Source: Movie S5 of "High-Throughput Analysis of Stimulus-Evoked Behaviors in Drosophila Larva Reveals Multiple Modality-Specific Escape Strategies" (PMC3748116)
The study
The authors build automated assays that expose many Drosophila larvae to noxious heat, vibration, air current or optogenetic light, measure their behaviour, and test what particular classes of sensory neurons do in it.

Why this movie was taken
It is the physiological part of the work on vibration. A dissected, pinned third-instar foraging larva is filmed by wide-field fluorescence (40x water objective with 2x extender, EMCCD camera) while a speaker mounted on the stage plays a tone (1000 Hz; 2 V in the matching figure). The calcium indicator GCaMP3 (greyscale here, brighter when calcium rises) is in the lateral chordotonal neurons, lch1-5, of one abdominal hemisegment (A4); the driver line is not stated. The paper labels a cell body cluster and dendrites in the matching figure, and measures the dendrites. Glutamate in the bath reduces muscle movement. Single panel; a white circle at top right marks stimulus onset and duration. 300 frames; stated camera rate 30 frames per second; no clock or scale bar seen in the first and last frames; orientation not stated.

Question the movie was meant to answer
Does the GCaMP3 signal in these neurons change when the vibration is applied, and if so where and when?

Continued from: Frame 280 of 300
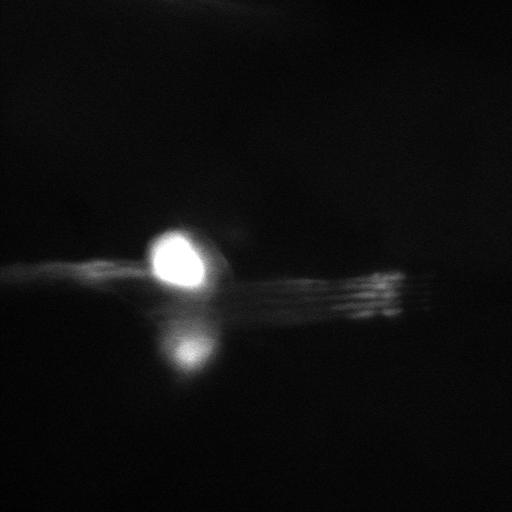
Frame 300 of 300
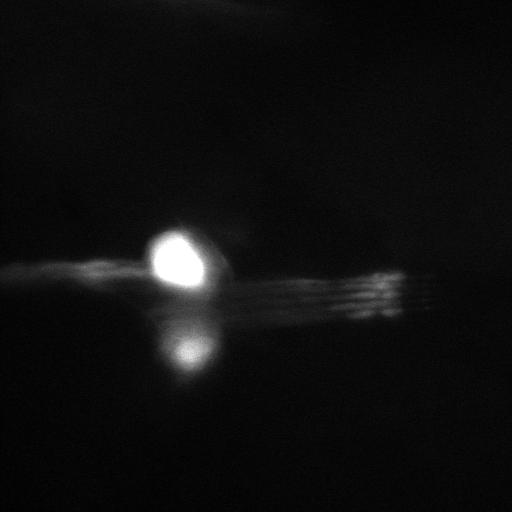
The chordotonal neurons are back at rest, about 5.6 s after the marker vanished. Over the last 0.67 s GCaMP3 in the axon bundle, shafts, cilia and unsaturated soma stays close to flicker, and the dendritic band reaches its starting level. Only the lowest strand's swellings keep a few per cent of excess. Pumps and exchangers once again match the calcium entering through any tonic firing.

Across the movie the response is large. The proximal cilia brightened within the first frame of the tone and levelled off within about 0.1 s; the axon bundle rose from the next frame and roughly tripled; the dendritic band more than doubled, filling slowly from both ends. All held or kept rising until about 0.33 s after the marker vanished, then fell, the cilia and axons with a half-time near 0.65 s and the band near 1.3 s. Transduction in the cilia driving spikes explains this order well, but this single trial cannot show how much of the dendritic calcium entered at the cilium and how much came with spikes spreading back.

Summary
Lateral chordotonal neurons turn strain on their ciliated dendrites into spikes that travel to the nerve cord. In other work, strain opens mechanosensitive channels in the cilium. Here the neurons held a steady GCaMP3 baseline for about 3.3 s. The marker was on from frame 100 to 130, about 1 s. The proximal cilia brightened by about half within frame 100 and levelled off by about frame 103, at nearly three times baseline. Dots along them, probably the ciliary dilations, followed within a frame, and the segments beyond within about 0.2 s. The axon bundle rose from frame 101 and plateaued at roughly three times baseline, probably through spikes opening voltage-gated calcium channels. The dendritic band more than doubled, but slowly, its middle lagging both the ciliary end and the shafts. The unsaturated soma gained only about 5%. Nothing fell when the marker vanished. Around frame 141 the cilia turned down and the axons followed; both lost half their gain in about 0.65 s, the dendritic band in about 1.3 s. By frame 300, near 10 s, nearly all of the organ matched its start, apart from slight probable bleaching.

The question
Yes. GCaMP3 rises strongly with the vibration in the cilia, axons and dendrites, and returns afterwards. The order is cilia, then axons within about a frame, then the bulk of the dendritic band. Four of the five dendrites respond strongly. Focus is a poor explanation, because total light in each region rises while the organ stays almost in place, and neighbouring compartments follow different time courses. What stays open is when the tone ended: the signal, and a minute shift of the somata, point to about frame 141, 0.33 s after the marker. One soma is saturated, part of the axon bundle reaches the camera's ceiling, and this is a single trial without a no-tone or channel-mutant control.

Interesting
1. Calcium appears first in the proximal ciliary zone, where Nanchung and Inactive sit in chordotonal cilia, and reaches the segments beyond the dots, where NompC sits (PMC9349282), only later. Entry may begin in the proximal zone and spread outward, or the faint distal segment may simply report late. Confidence is high that the cilia lead, low on which channel carries the calcium. Test with faster imaging of cilium-targeted GCaMP in *nompC* and *nanchung/inactive* mutants.

2. The band fills from both ends, its middle rising about 0.3-0.5 s after its ciliary rim, and it empties half as fast as the axons. Ciliary entry at one end and back-spreading spikes at the other could both feed it; sodium channels do occur in these dendrites (PMC10316460). Confidence is high in the timing, moderate in the cause. Test with tetrodotoxin, which should spare ciliary entry, and with knockdown of calcium pumps or exchangers.

3. One edge dendrite gains less than 20% in its band while the others gain about 100-240%. It may differ in mechanical loading, health or resting calcium. Confidence is moderate, because depth and indicator level also differ. Test with single-neuron labelling, volumetric imaging and a range of tone frequencies and amplitudes.

4. All compartments behave as if the vibration outlasted the marker by about 0.33 s. A misplaced marker or a wrong time base is likely; prolonged firing is possible. Test by recording the stage motion alongside the images.

